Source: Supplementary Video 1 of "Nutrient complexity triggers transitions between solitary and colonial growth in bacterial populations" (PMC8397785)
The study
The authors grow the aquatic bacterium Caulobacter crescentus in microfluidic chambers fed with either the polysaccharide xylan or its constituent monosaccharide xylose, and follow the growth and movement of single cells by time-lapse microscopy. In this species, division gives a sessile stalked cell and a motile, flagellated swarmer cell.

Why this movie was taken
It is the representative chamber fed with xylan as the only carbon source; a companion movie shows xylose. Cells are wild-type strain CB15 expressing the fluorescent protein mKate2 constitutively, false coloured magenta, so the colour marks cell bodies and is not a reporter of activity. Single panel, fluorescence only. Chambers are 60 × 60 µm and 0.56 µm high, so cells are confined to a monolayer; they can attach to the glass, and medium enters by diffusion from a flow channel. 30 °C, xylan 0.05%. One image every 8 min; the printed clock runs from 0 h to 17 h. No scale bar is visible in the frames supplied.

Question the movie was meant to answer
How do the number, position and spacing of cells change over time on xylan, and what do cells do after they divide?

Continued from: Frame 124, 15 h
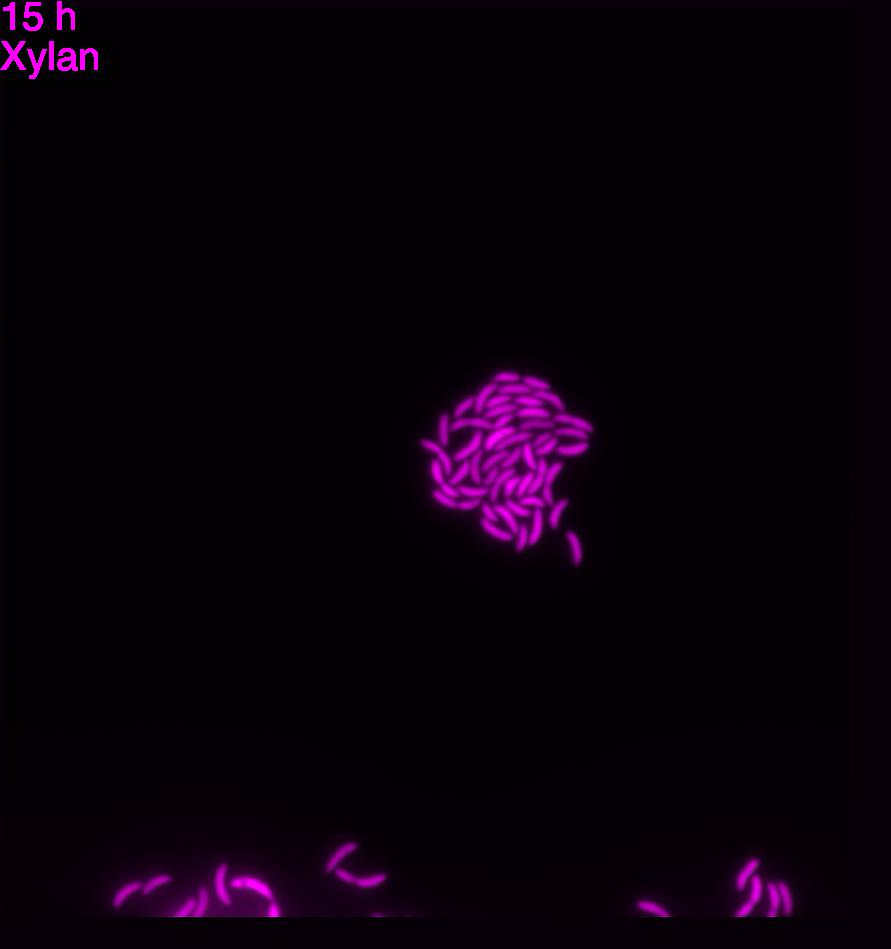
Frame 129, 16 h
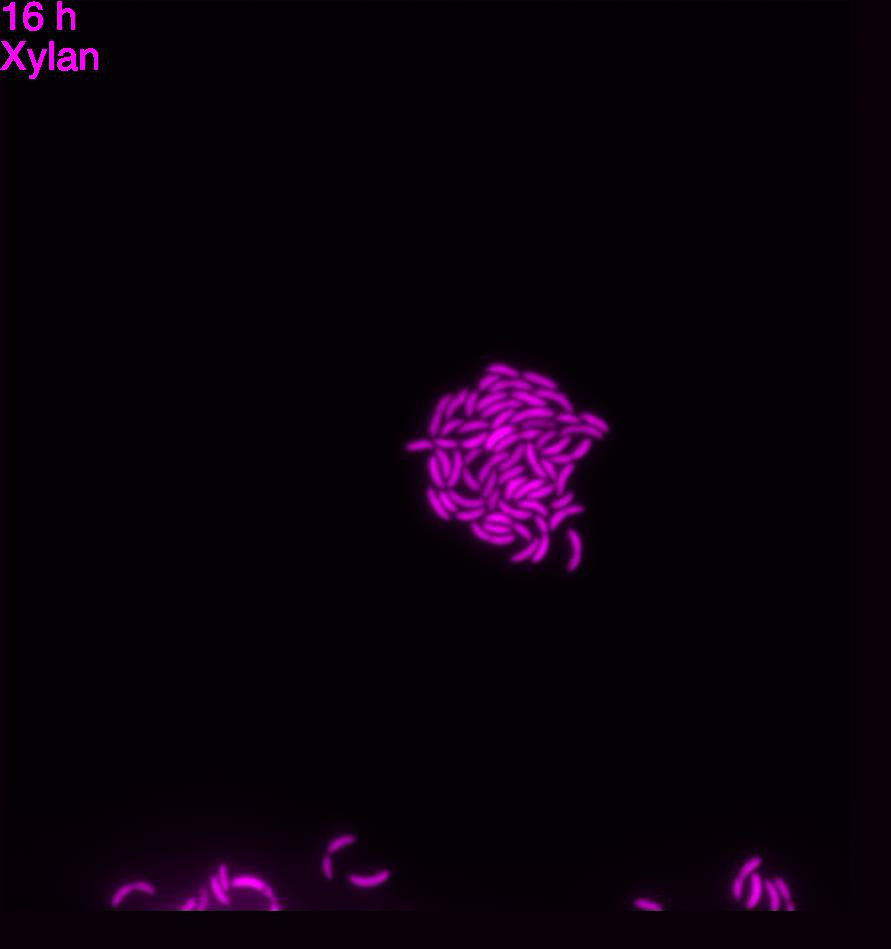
The mid-chamber microcolony keeps converting retained divisions into a denser monolayer, rising from about forty-five to roughly sixty cells in forty minutes, close to the pace set by its doubling time of just under two hours, so crowding shows no clear brake on growth. Short daughters close much of the flank gap. A flank cell just below the former bridge divides, and its outer daughter pivots until it points outward, while the bridging cell's own daughter stays upright beside it; several poles now converge on the inner end of the outward-pointing cell. This resembles the rosettes Caulobacter forms when holdfasts stick together (PMC7568532) and strengthens the case for end-on adhesion, though holdfasts are not labelled.

The recent settler beside the colony stays put and lengthens, so arrivals can resume growth here.

Small groups still lose offspring. Near the dense edge group, one of the two daughters called retained disappears within eight minutes, so that retention was only temporary; its sibling stays, lengthens and pinches again. In the isolated family, the original cell divides and its newborn inner half is gone in the next image, as in its previous divisions. The upper cell then divides, and both halves are still touching.

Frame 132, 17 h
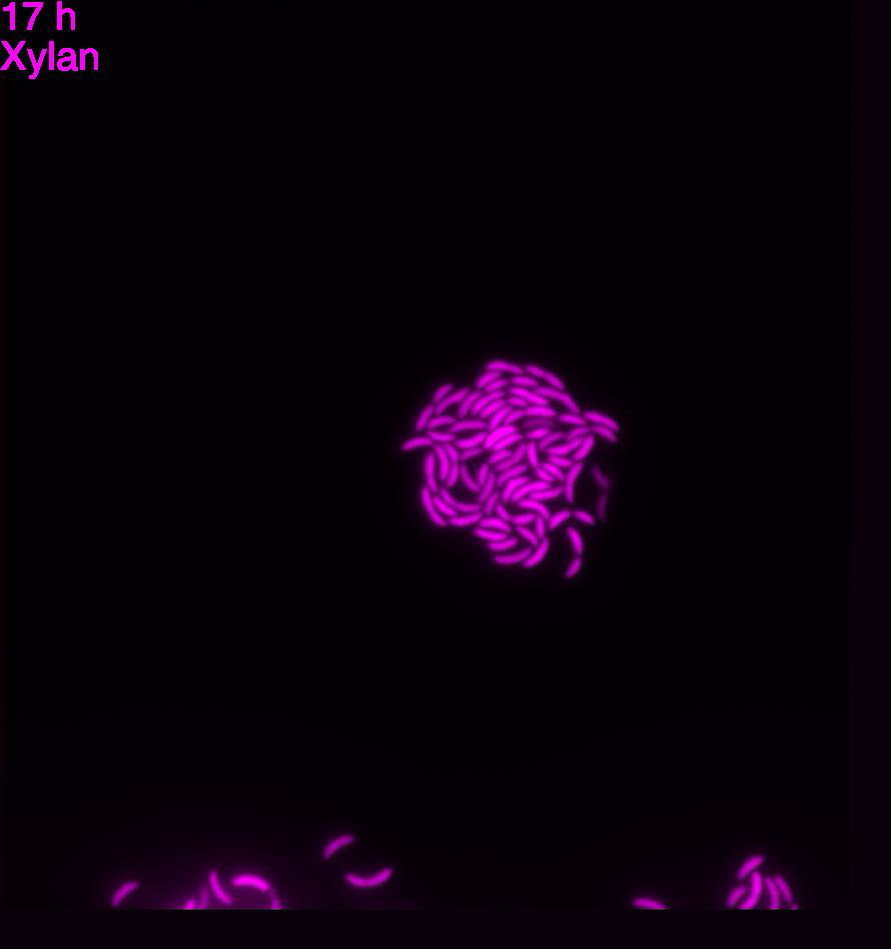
Division and release now occur side by side: the mid-chamber microcolony keeps growing, to about sixty-five or seventy cells, while small groups lose offspring. The settler beside it pinches and becomes two short cells end to end, still touching, so an arriving cell can found a lineage here.

The microcolony is not fully retentive. At its lower right margin, one of several short cells disappears within eight minutes, just as a faint, bent double streak appears outside the flank. The streak is probably that cell swimming during the exposure, although a passing swimmer could make it too.

In the isolated family, one of the upper cell's two touching halves is gone within eight minutes, so that retention was brief. Beside the dense edge group, the cell that had pinched again divides and loses its outer half, and the dense group itself loses a cell, while the far edge group keeps its members. Cells in a large cluster probably stay because of richer xylan products, adhesion and crowding, which this movie cannot separate.

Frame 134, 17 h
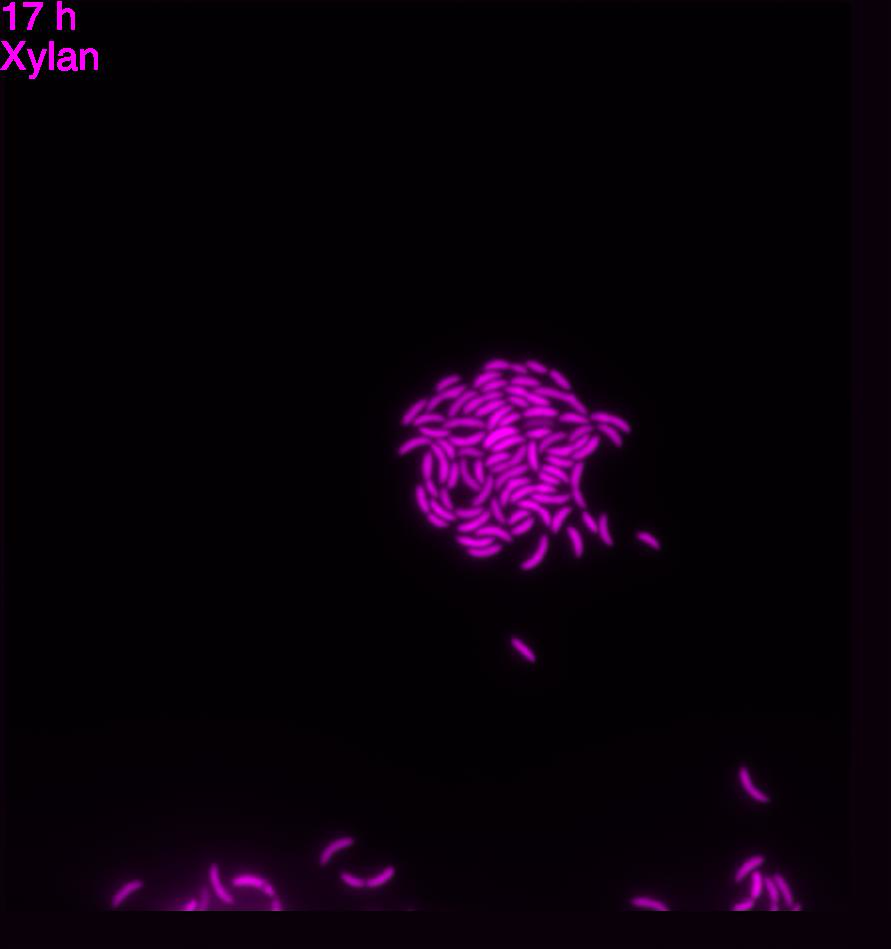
Cells are now coming and going around the microcolony's margin and landing on open glass, while growth continues inside. The settler's two daughters separate: within eight minutes the outer one leaves its place while its sibling stays, so its lineage was only briefly a pair.

Just off that flank, one cell appears as a round, blurred spot, probably standing upright on a pole, and another looks smeared. In other work newborn swarmers are pulled upright by their pili within seconds of division (PMC6581867). Eight minutes later, sharply outlined cells lie close by, as expected if loosely held swarmers were settling, though identities cannot be followed. Cells at the lower margin also rearrange, opening a gap.

A short cell lands alone below the colony and holds its place across two images. A longer, curved one does the same above the far edge group; its size argues against a newborn swarmer, so older cells may also detach.

Growth persists: in the isolated family, the pinched cell becomes two touching cells. Release therefore probably reflects division and imperfect adhesion rather than starvation.

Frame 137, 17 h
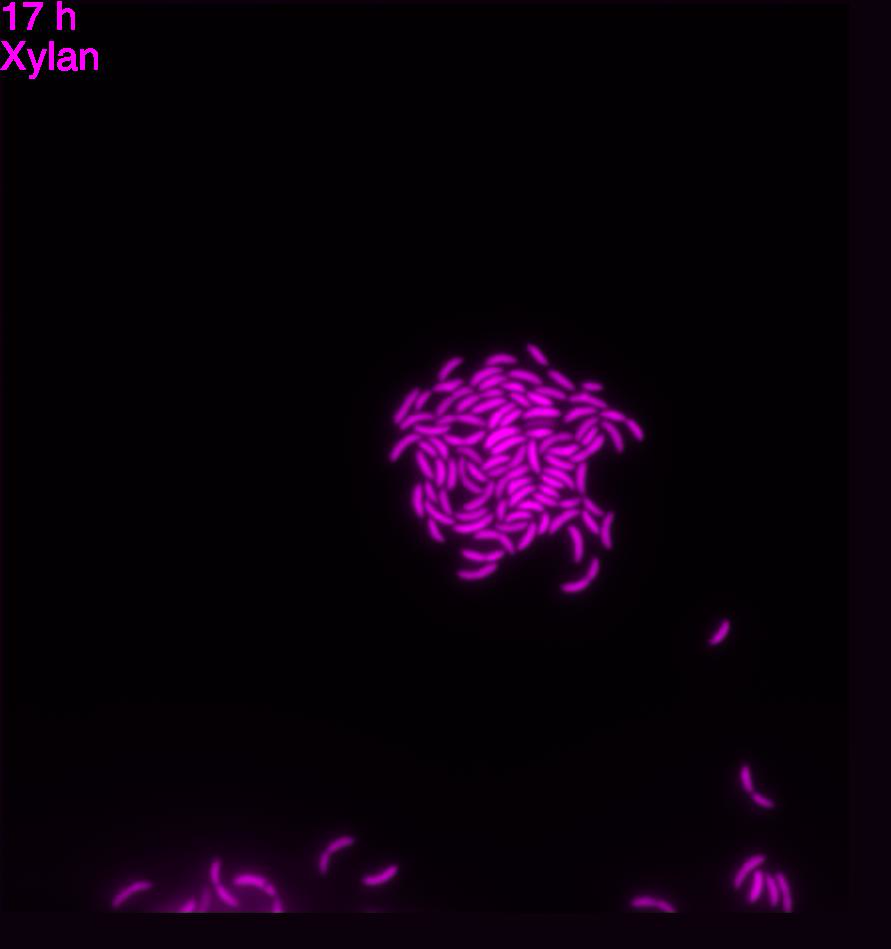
The population is still dispersing and growing at once, but attachment to open glass is proving reversible. The lone cell below the microcolony and the cell off its lower flank both hold their places for several images, then vanish between the last two, as a sharp cell appears farther out. It may be one of them resettled, though identities are lost. Only the curved cell above the far edge group behaves like a lasting arrival: it stays and pinches into two touching cells.

Inside the microcolony, division continues, with perhaps eighty cells now. A short cell at the top swings outward while staying attached. On the flank opposite the first rosette-like cluster, a second set of poles converges, and the outer cell there resolves into two end to end, so end-on contacts recur around the colony. Cells along the lower margin splay apart, and the long curved one probably shifted toward the flank, where it now looks nearly divided.

The isolated family's touching pair loses one member within eight minutes, while its upper cell pinches. Small groups thus still release offspring while the large cluster retains most, consistent with, but not proving, shared xylan products holding cells there.

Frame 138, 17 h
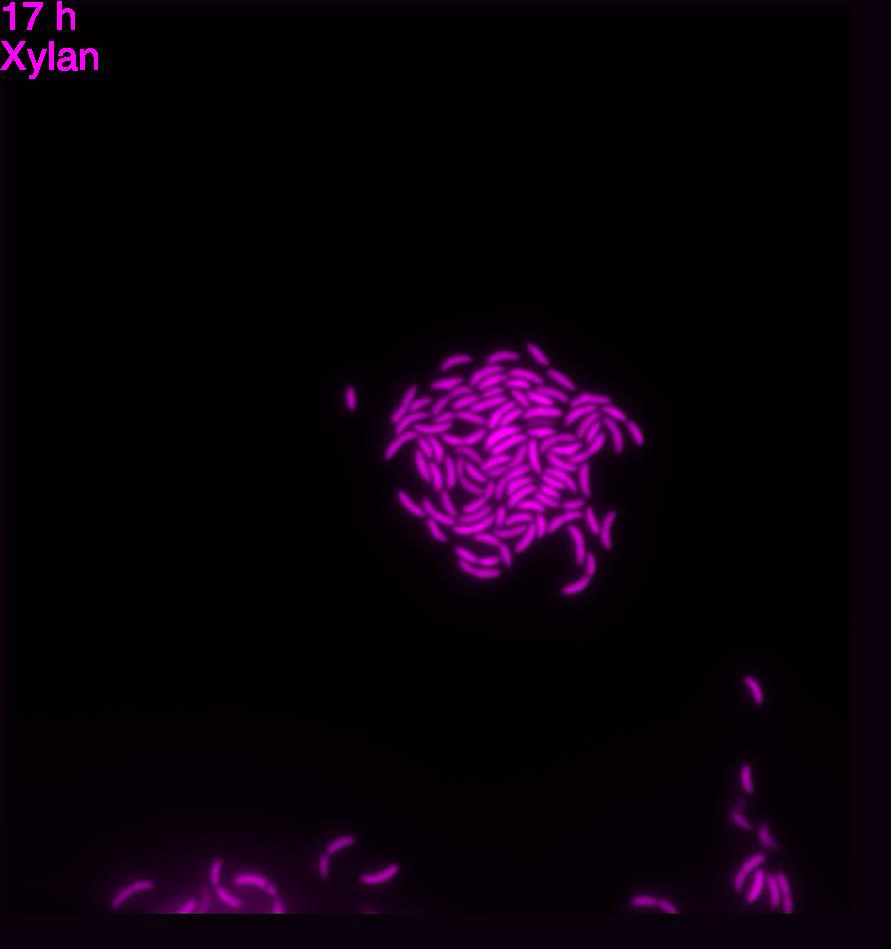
Division is now releasing mobile daughters almost as soon as they form. The curved cell above the far edge group, read as a disperser that stayed, has split: its upper daughter holds its place, while the lower one has left its position within eight minutes. Two cells, one with a smeared outline, now lie between that sibling and the edge group. One is probably the lost daughter, loosely held or still moving, and the other an arrival of unknown origin.

The lone cell off the microcolony is also gone from its place as a similar cell appears closer to the far edge group, and another single cell turns up beyond the opposite flank. A short cell at the microcolony's upper margin disappears over the same interval, but cannot be linked to either.

The microcolony still retains most offspring. Its long curved marginal cell is now two touching cells, another at the lower margin appears divided, and a flank cell swings outward while remaining attached. Shedding and growth thus continue together.

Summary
Caulobacter must break xylan down outside the cell or at its surface before importing the sugars, a process known from other work and not imaged here. Each division yields an anchored stalked cell and a potentially mobile daughter, so whether that daughter stays determines local density. At 0 h about twenty cells sat mostly along one edge. Until about 5 h, cells grew but most newborn halves vanished between images. The lone mid-chamber cell then divided; its daughter, or a replacement, detached and returned, giving a pair by 7 h, four cells by 9 h despite one loss, about ten by 11 h, two dozen by 14 h, and roughly eighty by 17 h. From 9 h its covered area doubled about every 1.8 h, mainly through retained division. The isolated family and the dense edge group kept dividing but kept releasing offspring, while the far edge group retained some. Lone cells paused on open glass from 5 h onward, and swimming streaks appeared at 15 h and 17 h. Near 17 h the microcolony lost some marginal cells and several cells landed nearby only briefly, while growth continued.

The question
The movie answers clearly for number and position, and partly for what cells do after division. On xylan, a scattered population becomes one dense monolayer of touching cells plus small edge groups, as the 0, 7, 15 and 17 h frames show. After division, one cell usually holds its place and regrows; the other may leave, as in the isolated family around 8, 10 and 13 h and repeatedly thereafter, or stay and pivot, as in the mid-chamber colony from 9 to 16 h. Retention is therefore common but neither universal nor permanent. Eight-minute intervals hide most swimming, so lost daughters are usually inferred swarmers. The companion xylose chamber begins with five cells and has about seven at 17 h, its stalked cells dividing while daughters leave, which supports an effect of xylan. One chamber each, with different starting numbers, cannot prove it, and the movie cannot show why cells stay.

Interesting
First, retention seems to rise with group size: the microcolony lost an offspring when it held only three cells, then kept nearly all until about 17 h, while the isolated family kept one daughter and lost nine between 8 and 17 h. Its cells divided about as often as the microcolony's, so release, not slow growth, kept it small. Accumulated xylan products could slow departure, but adhesion or crowding could too, and the dense edge group shed daughters despite its neighbours. My confidence is moderate, since one colony dominates. Tracking daughters across many chambers, on xylose and with motility mutants, would test it.

Second, poles converge at two places on the colony margin from about 16 h, resembling rosettes, so holdfasts may bind cells to each other as well as to glass. My confidence is low to moderate. A fluorescent lectin that labels holdfast, and a holdfast-deficient strain, would test this.

Third, the isolated family's original stalked cell divides at shortening intervals, from about 1.7 h early to about 1.2 h near 17 h. Sugar released into the chamber by a growing population could speed its neighbours' growth, or the cell may simply be adapting to xylan. My confidence is low, as this is one cell. Measuring cycle time against distance from large colonies would separate these.

